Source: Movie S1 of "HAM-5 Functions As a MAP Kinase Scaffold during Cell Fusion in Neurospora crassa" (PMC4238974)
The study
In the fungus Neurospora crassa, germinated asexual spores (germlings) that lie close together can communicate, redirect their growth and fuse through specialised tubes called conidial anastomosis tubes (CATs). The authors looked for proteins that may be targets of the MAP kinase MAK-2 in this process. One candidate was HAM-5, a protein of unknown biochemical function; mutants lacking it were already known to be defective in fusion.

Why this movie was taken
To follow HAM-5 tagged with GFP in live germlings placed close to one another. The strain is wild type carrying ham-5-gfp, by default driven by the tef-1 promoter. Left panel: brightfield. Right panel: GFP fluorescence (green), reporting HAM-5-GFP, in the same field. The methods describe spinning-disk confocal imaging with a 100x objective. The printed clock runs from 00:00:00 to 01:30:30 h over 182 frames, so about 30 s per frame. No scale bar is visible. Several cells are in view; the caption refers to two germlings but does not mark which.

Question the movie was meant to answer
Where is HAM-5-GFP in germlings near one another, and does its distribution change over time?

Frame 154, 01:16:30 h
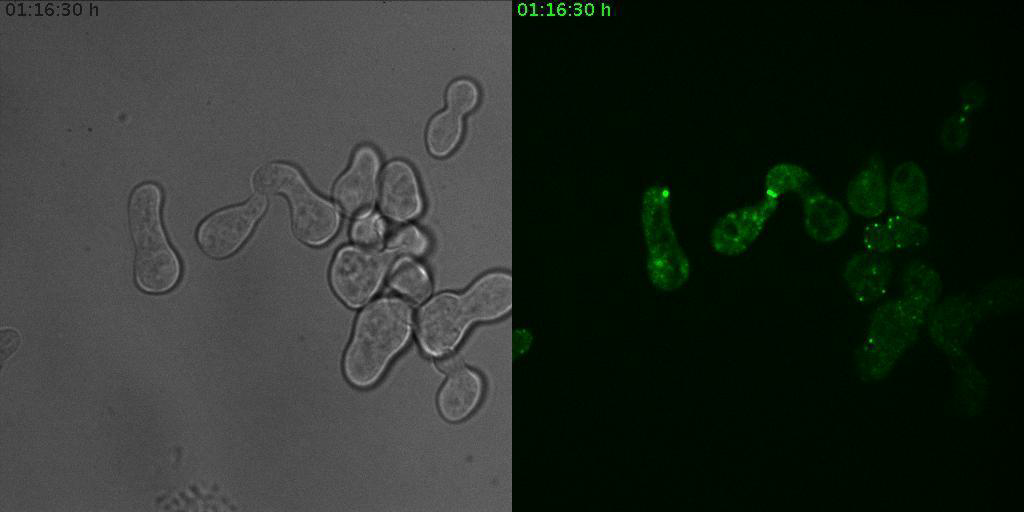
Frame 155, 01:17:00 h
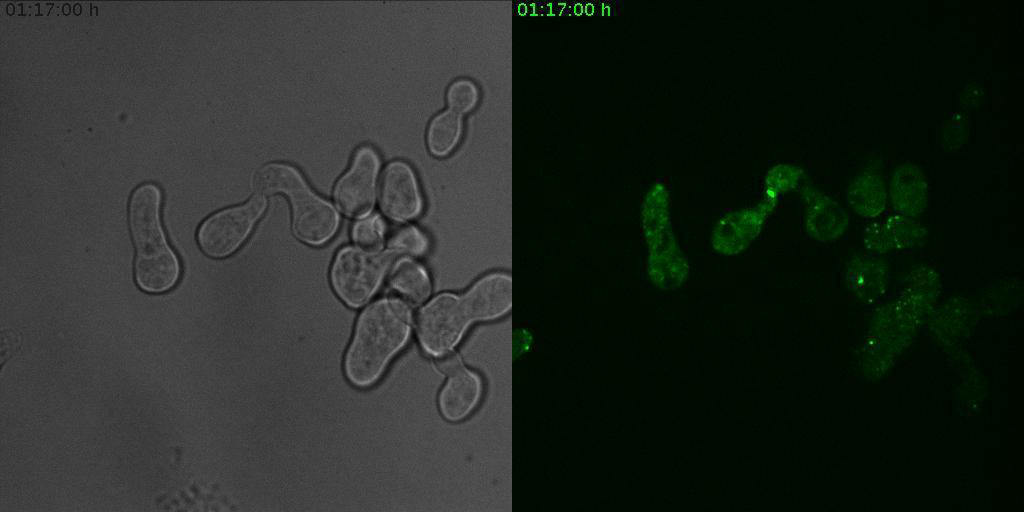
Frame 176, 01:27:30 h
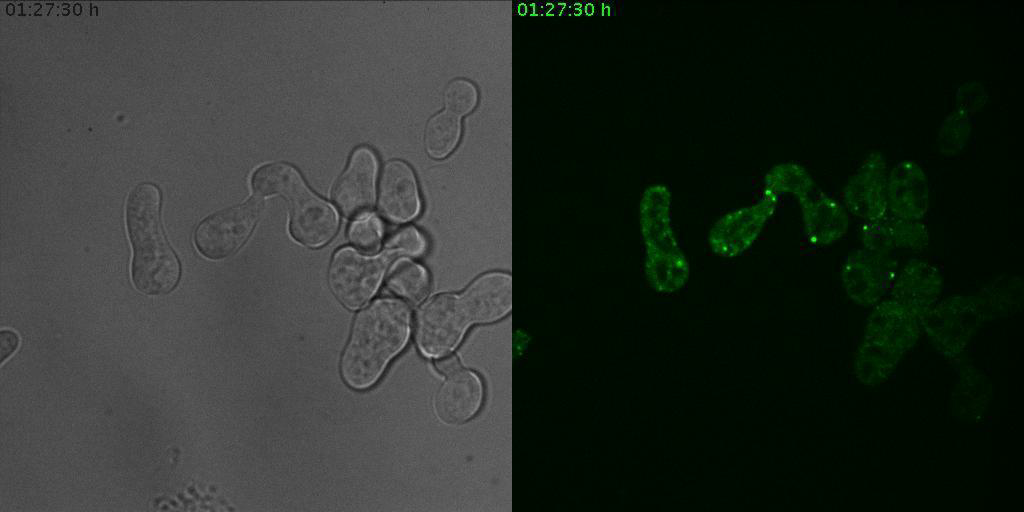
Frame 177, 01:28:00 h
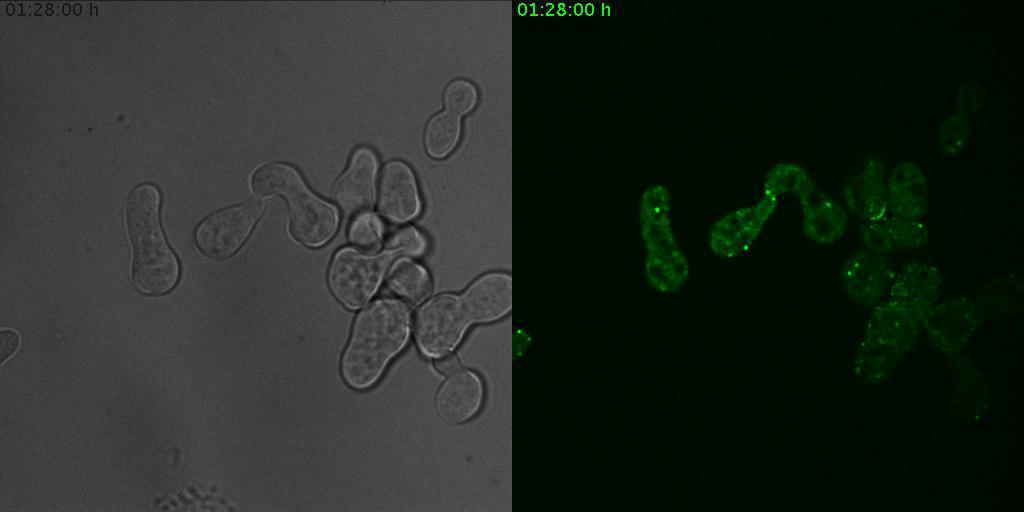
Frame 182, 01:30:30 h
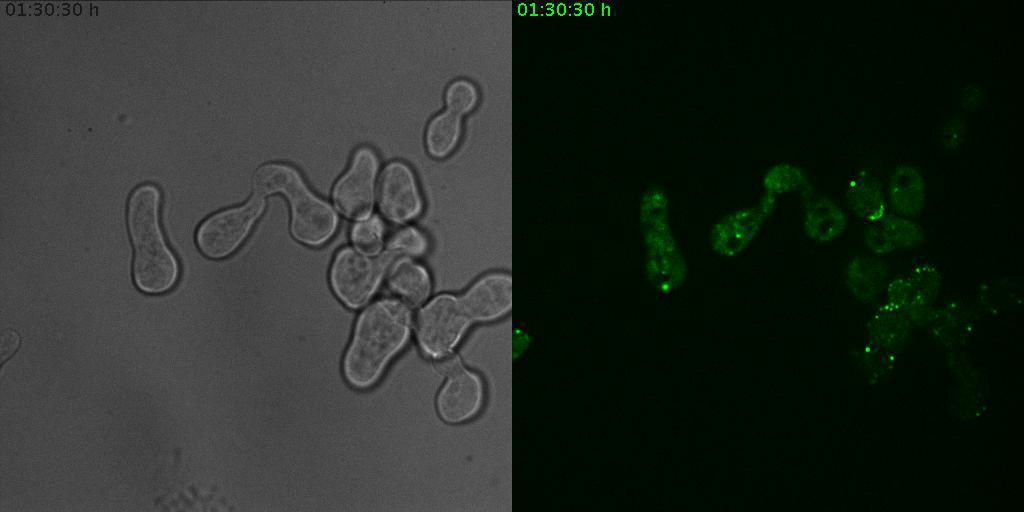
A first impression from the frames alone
The bent germling appears to leave its own phase and join its partner's. Frames: by its old rhythm the bent cell should have loaded near 01:19-01:22, but no crescent forms. It becomes punctate near 01:24-01:26 together with the tapered cell and the rounded cell, about 10-11 minutes after the tapered and rounded cells were last punctate. The upper cell, earlier nearly in step with the bent cell, forms a crescent near 01:18-01:20 as its previous rhythm predicts. The notes discounted the pair's synchrony because other cells were punctate too, but the rounded cell was due to be. Inference: the bent cell may be the one that changed phase, as fusion or a reset by its partner could cause. The step is seen once, and no pore is visible.

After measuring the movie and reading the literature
Two touching spores start pulsing together at last
In one pair of touching fungal spores, signalling bursts that had alternated for over an hour coincided once, about seven minutes after the bright patch between them vanished, but the tapered cell was further from its own schedule than the bent one, and shared pulsing after fusion is already known.

First the gap: nothing in Movie S1 dates a pore. The one proxy, diffuse GFP, did not level out between the partners; the difference grew from about 72 min. Fusion is inferred.

Communicating Neurospora germlings take turns: HAM-5-GFP forms tip crescents and puncta in one cell while dispersing in the other. The first reader suggested that the bent cell abandons its rhythm for its tapered partner's. I scored punctateness per cell after drift correction and projected each rhythm.

What is seen, in 1 of 1 touching pairs measured and for one pulse: the pair alternated for 77 min (r = -0.61); near 78 min the contact crescent collapsed and GFP became continuous through the neck; the next pulses coincided, tapered 85.3 and bent 86.3 min.

The attribution does not hold. The bent cell was due at 84-85 and was 1-3 min late (p=0.07). The tapered cell last pulsed fully at 66.8, was due at 79-80 and waited until 85.3 (18.6 min against 12.3, SD 1.6; p=0.02), in 24 of 24 settings. The puncta seen near 75 min are a weak shoulder like those after earlier pulses; even if counted, the tapered cell is the irregular one.

Chance is not excluded. The left, rounded and both small cells also peaked at 84-86 min, and 5 of 27 other pairings were as synchronous. The bent cell also came into phase with two neighbours it does not touch, which fits a small bent shift or plain jitter. Simulated independent pulses coincide this closely in 4-5% of draws, for a coincidence picked after it was seen; 1 of 53 comparable windows in other pairings switched as sharply.

Support comes from one hyphal pair in Movie S5: r = -0.69 before and +0.89 after the merger dated by the source, over four joint pulses. Movie S2 depends on the region chosen, S3 ends too soon and S6 is already fused. So no second germling pair confirms it.

The source already plots this change in hyphae (Fig 7C; also S6, S7), and a 2026 paper states that EOP-1 in germlings passes from anti-phase to synchrony after merger. What is left is one HAM-5 germling example and an untested idea that the partner due first forfeits its turn. Many pairs with a soluble marker, and unfused contacting pairs as controls, would be needed.

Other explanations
1. Chance coincidence of jittery oscillators, about 0.35. For: rounded, both small and left cells also peak at 84-86; 5 of 27 other pairings correlate as strongly; 2 of 4 other opposed pairings (0-70 min) became in phase, both involving the bent cell; chosen after the event was seen. Against: 4-5% chance for this coincidence, 1 of 53 windows, and its timing after crescent loss.
2. The bent cell alone jumped to its partner's phase (first reader), about 0.05. For: bent is 1-3 min late and changed relation to the rounded and one small cell. Against: the rounded cell was itself early (interval 9.6 against about 11); the bent delay is not significant (p=0.07); the tapered delay is larger, meeting the reader's stated refutation.
3. The tapered cell weakened or shifted before contact loss, counting the shoulder at 71-76 min as a pulse, about 0.15 (may coexist with 1 or the best explanation). For: GFP ratio changed near 72 min. Against: similar shoulders at 8.5, 25.5, 47.5. It still makes the tapered cell the irregular one.
4. Focus, bleaching, drift, splicing, under 0.03: upper and lower cells are out of phase in the same frames, mean GFP is flat and no spliced frame appears, drift corrected, JPEG ringing does not move peaks in 24 settings.

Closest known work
Nearest, PMC4238974 (source, opened): same protein, alternation to in-phase after fusion, plotted for hyphae (Fig 7C). Differs: hyphae, many cycles, no statement of which partner shifts.
PMC13075794 (2026, passages opened): N. crassa germlings 'transition from an anti-phase dynamic before fusion to synchronous behavior after cell merger' (n = 9 for post-fusion recruitment). Differs: GFP-EOP-1 at new growing tips, not HAM-5 puncta in the first cycle.
PMC10522335 (2023, passages opened): A. flagrans hyphae slow and entrain to anti-phase before fusion; nothing on post-fusion phase in passages read.
PMC4239118 (2014, passages opened): HAM-5 oscillation and contact accumulation in germlings; no post-fusion phase change in passages read.
Left as new: one HAM-5 germling pair with one joint pulse, and the size of each cell's shift.

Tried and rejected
Counting local maxima as puncta: did not follow visible pulses. Diffuse GFP ratio to date mixing: moved away from equality. Brightfield pore: focus-dependent, inconclusive. Movie S2: lower 5, 13, 22, 27.5; upper 8.5, 15.5, 22.5, 27; r from -0.52 to +0.33 with one region but -0.24 to -0.12 with body only, and I could not date its fusion, so not counted. Movie S3: GFP seems to pass to the dim upper cell at about 48-52 min, too late for another cycle. Movie S6: viewed only, already fused, about one cycle. Chance model using only the two regular neighbours gave 0%, because none of their 13 intervals reaches the length needed; too few to rely on.

